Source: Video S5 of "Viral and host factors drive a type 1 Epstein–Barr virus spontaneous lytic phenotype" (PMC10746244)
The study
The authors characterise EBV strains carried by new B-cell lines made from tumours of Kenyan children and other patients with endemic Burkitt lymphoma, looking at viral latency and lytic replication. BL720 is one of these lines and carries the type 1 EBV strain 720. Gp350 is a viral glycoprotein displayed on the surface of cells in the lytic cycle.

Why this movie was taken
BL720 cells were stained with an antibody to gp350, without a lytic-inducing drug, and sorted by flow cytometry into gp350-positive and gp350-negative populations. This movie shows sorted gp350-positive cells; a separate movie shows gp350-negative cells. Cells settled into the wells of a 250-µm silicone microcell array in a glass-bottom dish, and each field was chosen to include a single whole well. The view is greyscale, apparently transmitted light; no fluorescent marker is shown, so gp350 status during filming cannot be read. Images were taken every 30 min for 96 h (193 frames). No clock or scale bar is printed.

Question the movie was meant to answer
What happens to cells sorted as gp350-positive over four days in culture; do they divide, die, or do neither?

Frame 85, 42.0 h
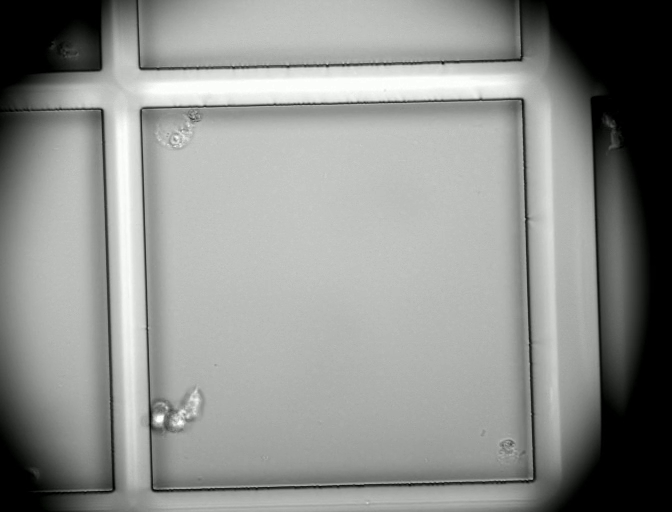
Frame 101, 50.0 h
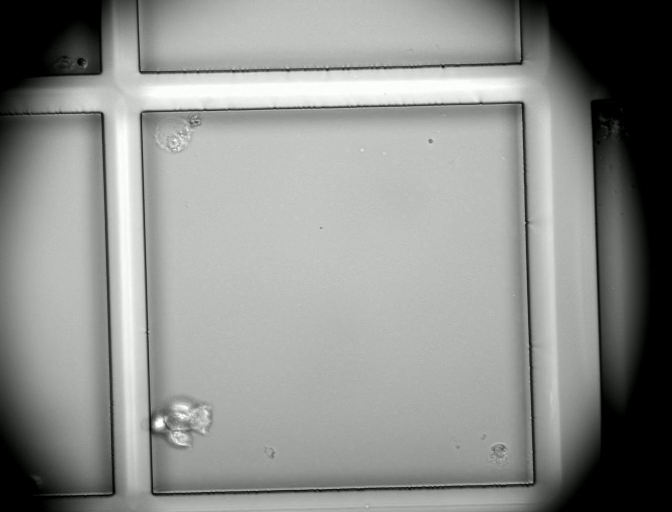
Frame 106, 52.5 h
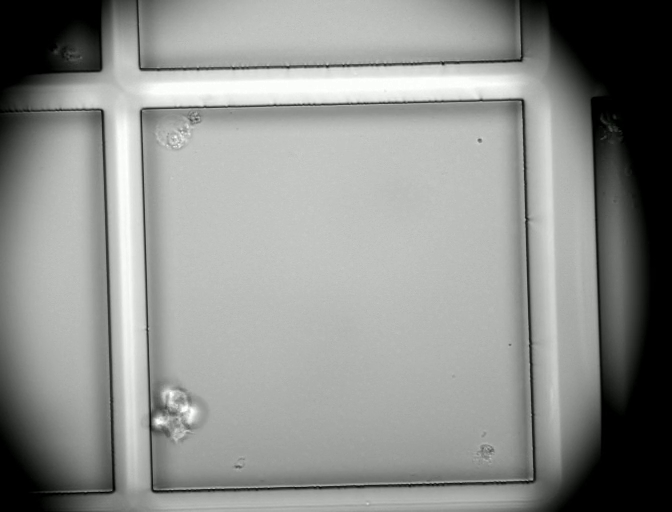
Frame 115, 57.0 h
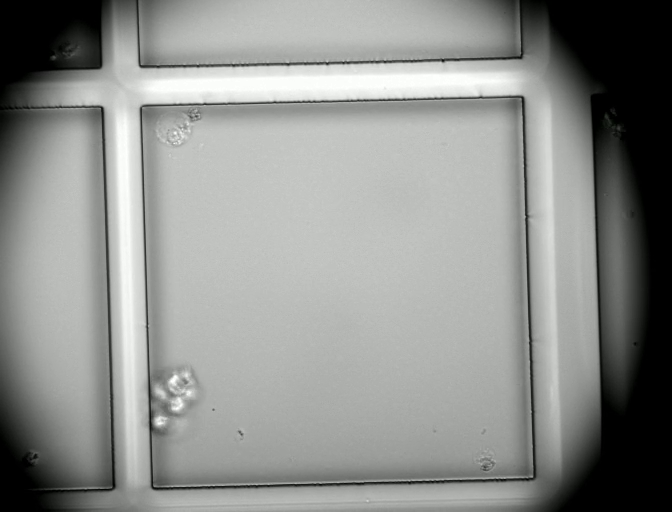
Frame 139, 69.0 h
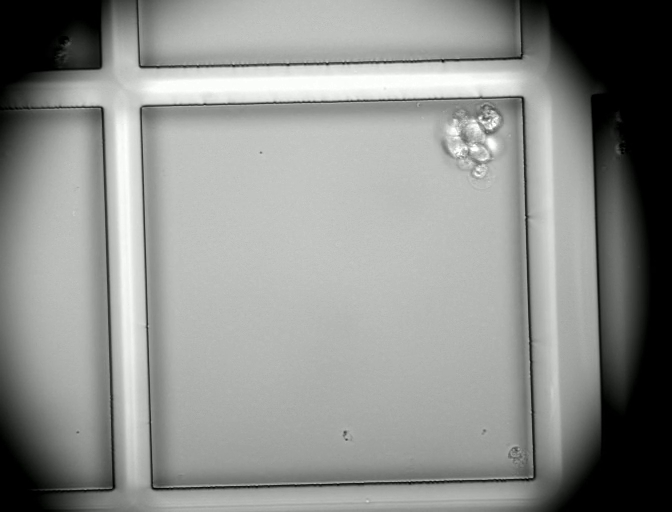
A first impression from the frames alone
A lineage founded by gp350-sorted cells divides. Frames: beside a fixed wall body, two rounded cells at 40.5 h become three similar cells by 41.5 h. At 84.0 h one cell stands alone, and at 84.5 h two equal, touching round cells about 11–12 µm wide lie in almost the same place. About six intact-looking cells are present at 57.5–58.5 h, before the clump reaches the corner corpses, so collecting those corpses does not explain that count. Knowledge: gp350 is a late lytic product, and lytic cells are usually expected to arrest and die. Inference: these founders carried bound virions, were mis-sorted, or survived late gene expression. No furrow is resolved, and gp350 status during filming is unknown.

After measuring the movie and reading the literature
Some cells sorted as virus-producing still divide
In one filmed well, three of five living lymphoma cells sorted for a late Epstein–Barr virus surface protein died, while at least one of the other two founded a dividing group, as the source paper already reports.

Whether the dividing cells had themselves made late viral protein cannot be tested here: no marker is filmed and frames are 30 min apart. What can be tested is division, and it is real.

Five living-looking founders and one faint body start in the well. Three of the five die without a visible division, one by about 8 h, one shrunken by about 15 h, and one swelling and rupturing at 22.0-22.5 h. The other two, lower left, give the growing group. So the claim is narrow: at least 1 of 5 founders divided.

Both reported events are there. At 40.5 h two round cells sit beside a wall body, and at 41.5 h there are three, with no free cell in the well to arrive. The larger cell is unchanged at 41.0 h, so the smaller one would have divided, and stacking in depth is not excluded. The second event is stronger: a cell leaves the clump at 83.0 h, stands alone at 83.5 and 84.0 h, and is two equal touching cells at 84.5 h, centres about 11 µm apart. The diameter fit for that pair is poor, and the area change alone proves nothing. At 57.5-58.5 h I count about five intact bodies and one granular body, not six intact cells; the corner corpses are still separate.

Clean splits occur in three of the four other gp350-positive movies. S3 gave none over the interval checked. The gp350-negative movie gains cells, with only a probable split. Division is therefore not shown to be special to the positive sort.

The source paper reports this. It states that gp350-positive cells divide as often as negative cells, plots wells with division or death, and pictures a dividing cell that matches Video S4. Dye dilution supports it for the population. Its well score counts any division, so it can hide founders that died, as in this well.

The cause stays open. BL720 gp350 staining is continuous across the gate and the line releases particles. The authors' reply, similar gB frequency, comes from separate panels. Survival after late expression, bound virions, weak positivity and mis-sorting all remain possible for this lineage; that is inference. A related study expects most fully lytic cells to die.

Verdict: observation confirmed with a smaller count, cause untested, already in the source paper, low interest.

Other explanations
(a) Unstacked or arriving cell: about 0.05 for 84.5 h, where the cell stood alone for two frames; about 0.2 for 41 h, since depth beside the wall body is unresolved although the well held no free cell.
(b) Collected corpses inflate the count: corner corpses excluded before 58.5 h; the wall body may add one, so I use five, not six.
(c) Bound virions, weak positives or mis-sorting: for, the BL720 gp350 signal runs continuously across the gate (Fig 1A; Fig S2), the line releases particles (Fig 1B), and the passages of Methods read describe no virion stripping or late-protein stain on sorted cells. Against, intracellular gB is found at a similar frequency, 11.4% against 13%, but in separate panels and not the same cells. About 0.5 for this founder, untested.
(d) Fragmentation mistaken for division: unlikely for the 84.5 h pair; dying cells here look granular, shrunken or swollen.

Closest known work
Nearest: PMC10746244, the source paper (opened, passages and Fig 4): same movies, same conclusion. What is left as new: only the frame-level account of this well (2 events, and the fates of 5 founders), which is detail and not a new finding. PMC11563402 (opened, passages): single-cell states after induced EBV reactivation; says most fully reactivated cells are likely to die and gp350 needs viral DNA replication; no filmed division. PMC13029708 and PMC3053391 (not opened, search openings only): abortive and refractory states; Rta and G1 arrest in 293 cells.

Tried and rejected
Whole-well gradient segmentation merged cells with walls and was dropped. Radial-edge diameters were stable for the large 40.5 h cell but not for touching cells. Area change is not a decisive test, though the same measure follows the clean S4 division. I first took granular bodies right of the clump for the 84 h event; they are separate. Splicing rejected. A clean split in S3 or S6 was looked for frame by frame and not found, which limits those two movies to cell-number gain. Searches for bystander gp350 or filmed lytic division found no closer case.

